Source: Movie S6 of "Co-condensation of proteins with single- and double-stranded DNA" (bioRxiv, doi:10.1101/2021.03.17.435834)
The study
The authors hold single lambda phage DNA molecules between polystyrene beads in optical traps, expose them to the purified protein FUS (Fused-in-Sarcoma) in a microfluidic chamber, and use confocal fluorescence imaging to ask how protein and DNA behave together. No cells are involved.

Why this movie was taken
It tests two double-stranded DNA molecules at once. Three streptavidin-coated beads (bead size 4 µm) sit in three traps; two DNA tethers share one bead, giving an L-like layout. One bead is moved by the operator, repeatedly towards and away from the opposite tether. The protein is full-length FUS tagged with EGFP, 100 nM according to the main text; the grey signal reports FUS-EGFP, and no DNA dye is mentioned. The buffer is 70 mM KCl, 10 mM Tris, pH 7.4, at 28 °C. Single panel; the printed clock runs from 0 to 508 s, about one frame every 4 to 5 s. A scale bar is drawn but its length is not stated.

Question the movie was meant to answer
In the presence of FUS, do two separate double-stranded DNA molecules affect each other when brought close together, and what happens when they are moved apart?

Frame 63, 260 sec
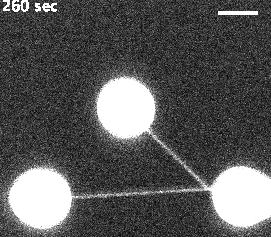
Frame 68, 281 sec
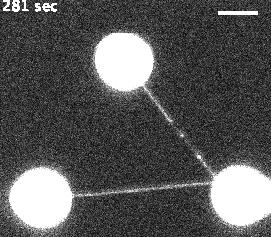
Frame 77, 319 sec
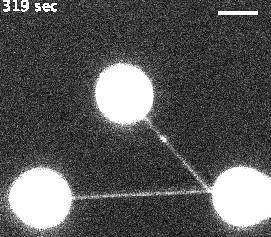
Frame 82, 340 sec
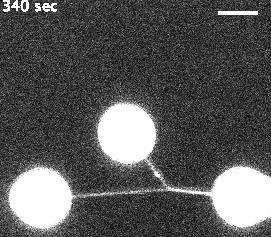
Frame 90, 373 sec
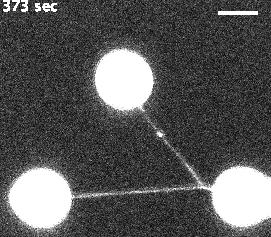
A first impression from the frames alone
FUS pairing is harder to undo than to form, and the stem keeps shrinking while the bead rests. Seen: at nearly the same bead position the stem is about 2.9 µm closing (193-197 s) but about 4.3 µm opening (243-248 s). It also shortens with the bead still at 168-172, 252-256 and 470-474 s. Closing usually reaches a plateau within one frame. Inference: many FUS bridges form quickly but break on a seconds scale, so DNA-DNA adhesion has a rate and is not only a reversible energy per length. A reversible capillary-like balance alone would not give a loop.

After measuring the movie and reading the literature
FUS-glued DNA strands resist being pulled apart
In one movie of one pair of DNA molecules coated with the protein FUS, the joint between them was on average 0.5 to 2 µm longer while being pulled open than while closing at the same bead position, in all four cycles that could be compared; why is untested.

What could not be tested comes first: there is no force record, no change of pulling speed or hold time, no second molecule pair, and no movie without FUS. Everything below concerns one pair of DNAs in one movie.

Two lambda DNA molecules share a bead. Brought together in FUS, they zip into a stem starting at that bead. Does the fork follow the same path when the free bead is withdrawn?

It does not. With bead positions matched to under 2 px, the quoted stem is 2.8 µm closing and 4.3 µm opening. Opening exceeds closing in 4 of 4 testable cycles, by 0.50, 0.78, 1.51 and 1.80 µm on average; a second detector gives 0.79, 0.78, 1.34 and 1.90 µm. Noise is 0.08 µm. The shared bead stays put between matched frames, so drift or rotation is unlikely.

Fork angles indicate peeling drive relative to fixed-tether tension. It is higher on opening in 12 of 12 matched frame pairs, though one ratio is only 1.03, and it falls at 3 of 3 following closings. Against this, the very first opening shows no excess over the next closing, and single-frame values touch or overlap in cycles 3 and 5. Inference, under force balance: the front needs more pull to retreat than to advance.

The creep is real but uncommon. With the bead still, the stem loses 0.37-0.87 µm in 4.2 s in 4 of 17 opening rests; two are marginal and 11 do not move. Frames 59-60 hold 1.5 µm of extra stem and stay put. Scan timing does not explain the slips. A pinned front that occasionally slips fits better than steady bond-breaking, but two-frame rests cannot decide, and the molecular cause is untested.

One trap: after the long stretch at about 281-315 s the moved tether no longer pulled the shared bead at 11-13 µm. Its effective length or stiffness had changed, so only cycles 2-3 are clean, and loop growth is not evidence of ageing.

The source paper reports reversible zippering that needs the low-complexity domain and shows stills (Fig. 6I-K); no loop is mentioned or plotted in the text, Fig. 6, Fig. S5 or supplement passages examined. Movie S5 gave no consistent loop. The nearest opened work is HP1α-DNA strain memory, then PARP1 bridges between two DNAs. New here is the loop at a two-DNA FUS fork: a modest new case of a familiar kind.

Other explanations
SCAN TIMING as the creep (5%): the image is scanned top to bottom, so a bead move after the bead but before the fork was scanned would mimic creep. Against: frames with a bead caught or settling in mid-move (7, 68, 70, 73, 75, 92, 94, 115) are the first after a move; creep is read in the second, bead within about 0.25 px.

SHARED-BEAD ROTATION OR TRAP DRIFT (8%): shared and left beads match within 0.4 px in 17 of 17 pairs, and the stem line misses the shared-bead centre by 0.2-1.5 px on average in both branches of cycles 2-4 (2.4 px in cycle 5 opening). A shift of 0.5-2 µm would need more. Caveat: the anchors lie in the bead glare and were not seen.

CHANGED MOVED TETHER (about 60% as part of cycles 4-5). For: loss of pull at 11-13 µm. Against as the whole account: loops of 0.50 and 0.78 µm precede it, and the tension ratio is higher on opening.

SLOW STRENGTHENING by time, contact or more FUS: can coexist. Both branches rise with cycle; tether brightness rose 89→103 by cycle 3, then was about 98. Confounded with contact depth and the tether change. Cannot alone explain the drop at each next closing.

STEP SIZE: cycle 3 closing and opening steps were alike (8-13 against 9-13 px), so unequal speed does not make that loop; cycle 4 opening was faster.

LOCKED STRAND REGISTER (20% as contributor): not excluded.

REVERSIBLE BALANCE ALONE (15%): disfavoured by 12 of 12 matched pairs, but one is almost equal, the first opening shows no excess, and force was not measured.

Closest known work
Nearest, opened: PMC7932698, HP1α-DNA stretch-relax cycles on one DNA: condensates resist disruption, retain memory of past strain, and force relaxes at fixed extension. Same: history-dependent protein-DNA cohesion that can relax under hold. Different: one DNA, HP1α, measured force, no two-DNA front.
PMC8357241 (opened): PARP1 bridges two braided DNAs, which do not unwind on return until free protein is washed out (<30 s). Same: bridging of two DNAs harder to undo than to make. Different: a crossing, not a zipper front.
PMC5681504 (opened): H-NS bridges between DNAs rupture under AFM pulling; passages read show no rezipping loop.
PMC13168374 (abstract only): ComEA bridging condenses DNA reversibly. PMC8617895 (abstract only): unfolding-refolding hysteresis is common.
LEFT AS NEW: an open-close loop in the position of a FUS-zipped two-DNA fork, with most rests stationary and a few slips. Not found in ten searches; the journal version of the preprint was not found in this index, so it is unchecked.

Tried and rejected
The first fork fit timed out; the next failed where the stem was hidden or the start was poor (e.g. 89, 114) and was redone with more starts and bounds. Frames 8, 9, 84 and 106 were set aside as hidden in glare; the apparent +2.89 µm at 84→85 is such a misfit. Absolute force from chain elasticity was not used: fixed-tether extension is too near full length and bead size too uncertain. Ageing from loop growth was rejected as confounded. Drift as sole cause was rejected at 3 of 3 turnovers. S5 was tried as a repeat and gave no consistent brightness loop.

